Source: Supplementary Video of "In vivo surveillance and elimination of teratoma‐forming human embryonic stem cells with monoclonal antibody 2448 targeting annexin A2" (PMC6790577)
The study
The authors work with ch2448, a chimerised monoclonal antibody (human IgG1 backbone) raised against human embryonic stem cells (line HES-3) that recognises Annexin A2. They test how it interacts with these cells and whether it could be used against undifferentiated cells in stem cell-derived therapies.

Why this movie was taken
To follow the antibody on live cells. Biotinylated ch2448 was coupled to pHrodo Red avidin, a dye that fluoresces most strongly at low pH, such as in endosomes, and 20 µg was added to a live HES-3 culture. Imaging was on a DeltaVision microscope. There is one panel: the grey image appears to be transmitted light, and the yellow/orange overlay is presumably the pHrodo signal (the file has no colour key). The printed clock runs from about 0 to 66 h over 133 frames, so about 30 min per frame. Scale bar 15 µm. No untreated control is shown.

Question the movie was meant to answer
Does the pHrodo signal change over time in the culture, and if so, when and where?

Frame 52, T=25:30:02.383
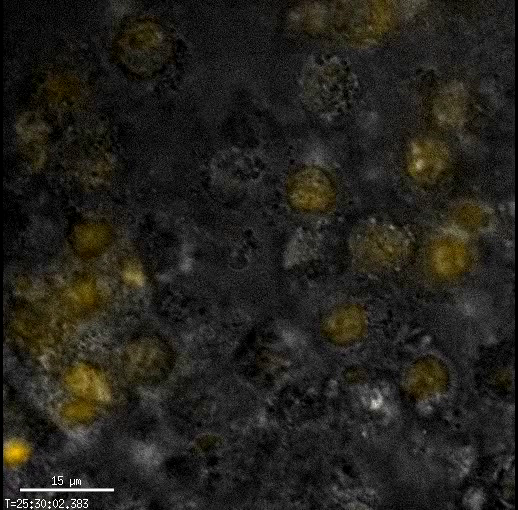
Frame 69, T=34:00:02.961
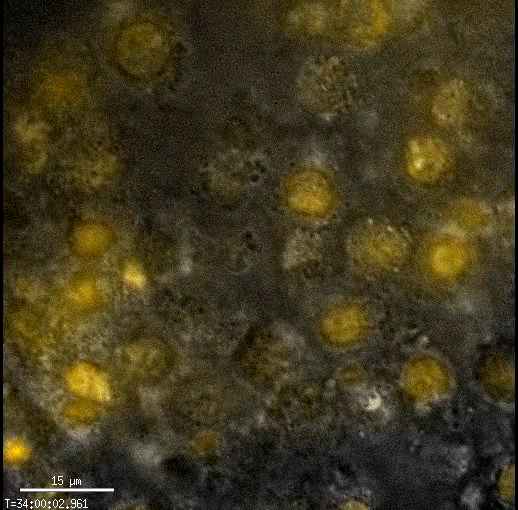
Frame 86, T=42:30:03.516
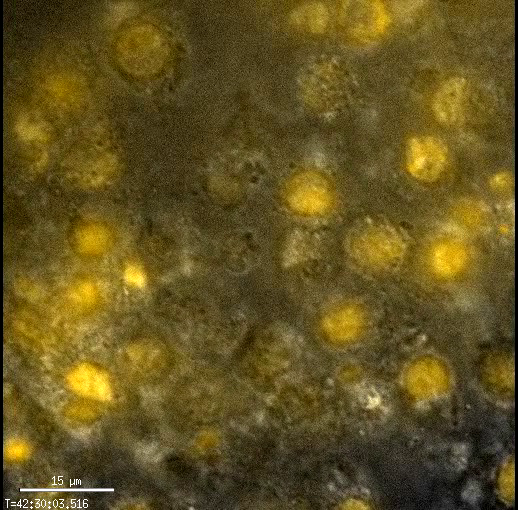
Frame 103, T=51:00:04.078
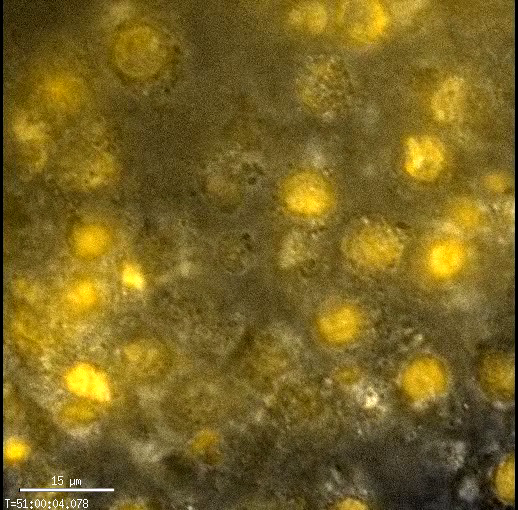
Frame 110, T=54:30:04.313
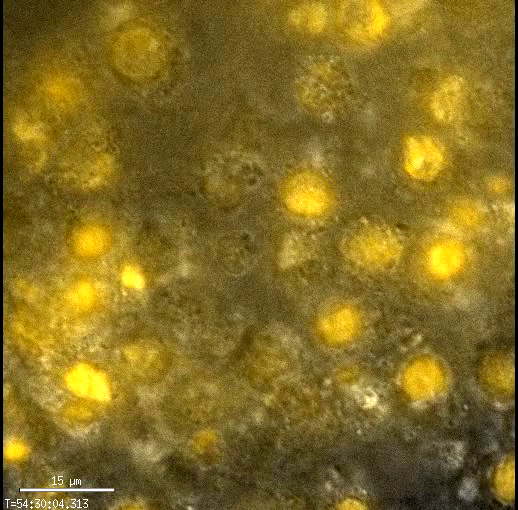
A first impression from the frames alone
Signal fills a nucleus-like core while surrounding granules stay weakly labelled, the reverse of an endosomal pattern. Seen: in the clearest body, pHrodo occupies a smooth central disc of about nuclear size, and the corona of refractile granules around it gains little. A second body has a lobed, brighter interior inside a dim rim. No puncta resolve. Established: endocytosed antibody should collect in perinuclear vesicles and spare the nucleus; avidin is basic and glycosylated and can bind nucleic acids nonspecifically. Inference: many bright bodies may be nuclei of permeabilised cells, or naked nuclei left after swelling and collapse, staining through avidin rather than through surface Annexin A2. A condensed cell full of blurred lysosomes could look similar.

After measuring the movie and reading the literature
Antibody dye fills motionless, possibly dead, stem cells
In this one movie an acid-sensing antibody label spreads through the inside of compact bodies that had stopped moving hours earlier, which suggests staining of dying cells more than ordinary uptake, but death, the nucleus and the role of avidin are all untested.

The first reader saw pHrodo fill a nucleus-like core while surrounding granules stayed dim, and inferred nuclei of dead cells stained through avidin. No viability dye, DNA stain, LAMP1, isotype or avidin-only control exists in this movie, so cause and mechanism are untested.

The distribution is partly there, in one clear body (n = 1). Its label fills a disc 9-10 µm wide, out to about the dark rim. On the clean right side the granules carry 0.25 of the core excess, within the halos of four of four compact bodies (0.16-0.28). Against this, taken over all directions it has the highest ring fraction of 26 label peaks (0.30); a labelled neighbour contributes, but some corona label is not excluded. A second body is lobed, at low contrast.

Two parts fail. The disc is not smooth: colour starts at frame 43-44 around a 3 µm inclusion present since frames 12-16, and the upper half stays brighter, about half of it late background. And 'no puncta' means little, because simulated puncta at 20% hardly changed the texture. 'The reverse of an endosomal pattern' is too strong.

Timing leans towards dying cells. Ten of ten labelled bodies kept a stable texture from frame 13-24, yet coloured only at frame 37-45, about 8-16 h later. But four of four weakly labelled areas froze too, so freezing does not explain which bodies take label, and a settling stage or focus could contribute. Background rises as well, faint signal is clipped or quantised away, and late bodies saturate.

I put diffuse labelling of dying cells or remnants at about 50%, blurred endosomes at 25%, and a pH-driven rise alone at 15%. That the disc is a nucleus is about 20%; a shrunken cell would fit, and the inclusion could be nucleolus or vacuole. Avidin as cause is about 8%.

The paper presents the video as internalisation 'as fast as 18 hr'. Figure S3 shows clumpy signal in spread cells, unlike this field; neither it nor Figure 2 has a nuclear stain. The same antibody with another acid-sensing dye entered IGROV1 cells within 15 minutes, with azide and dye controls. Antibody entry into membrane-compromised dead cells is known, and pHrodo-labelled apoptotic cells fluoresce without engulfment. What remains is a caution about one movie: a possible new case of a known kind. A viability dye, a DNA dye and pHrodo-avidin alone would settle it.

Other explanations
1. Endosomal or lysosomal label in rounded cells, blurred by widefield and colour compression (about 25%). For: Figure S3 shows clumpy internal signal in spread cells; the codec would hide puncta; focal first colour at an inclusion that could be an acidic vacuole; highest ring fraction in the corona body. Against: right-side granules show no excess over blur; bodies were still for about 8-16 h before colour.
2. Acidification of medium or dying cells brightening conjugate already bound (about 15% as sole cause, likely a contributor). For: cell-free regions rise too; pHrodo on apoptotic cells gives MFI 381 at pH 8 and 532 at pH 6 without engulfment. Against: a single shared course fits 629 blocks only loosely (r = 0.70-0.76).
3. Autofluorescence of dead cells or a display or exposure change (about 5%). Frame 133 is such a jump; the earlier rise is selective while grey stays nearly flat.
4. Other or mixed (about 5%).
Nuclear Annexin A2 bound after permeabilisation is a sub-case of the best reading; a nuclear pool is known, untested here.

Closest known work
Nearest: PMC2645692 (opened passages), with PMC12164067 (opened passages): the La-specific antibody APOMAB enters cancer cells that lost membrane integrity and binds an intracellular ribonucleoprotein. Same: antibody label inside dead cells. Differs: known antigen, viability dye and isotype control used. What is left as new here is only the suspicion that this ch2448 hESC movie may show the same kind of thing.
PMC6790577 (source, opened): same experiment, read as internalisation.
PMC5862572 (opened passages): same antibody with CypHer5E in IGROV1 cells, signal within 15 min, reduced by azide, dye-only control. Differs: cell line, no avidin, minutes rather than about 18 h.
PMC6286334 (opened passages): pHrodo-annexin A5 on apoptotic cells emits even at pH 8, more at pH 6, without engulfment. Differs: different ligand, bound to the surface.
PMC3511559 (opened passages): Annexin A2 accumulates in nuclei after genotoxic stress; no antibody uptake.
PMC3168876 (abstract only): Annexin A2 binds RNA.
Searches 18, 25 and 30 found no test of avidin staining nuclei in unfixed dead stem cells; avidin's basic charge is established knowledge, untested here.

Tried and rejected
- 'Freezing marks the labelled bodies': rejected; 4 of 4 weakly labelled cell areas froze too.
- 'Granule-ringed bodies form a class': not supported by the 26-peak census; n = 1.
- One spatial map times one time course plus a threshold: r = 0.70-0.76 on 629 blocks, not claimed.
- Puncta test: failed its positive control.
- Granularity against label over the field: rho +0.47, opposite in sign to 'granules exclude label'; confounded by empty background.
- Motion test with a 'bead' window: invalid, included the scale bar; replaced by checks.
- Dark-rim radii for A, B, C, E: unstable (8-28 px), not used.

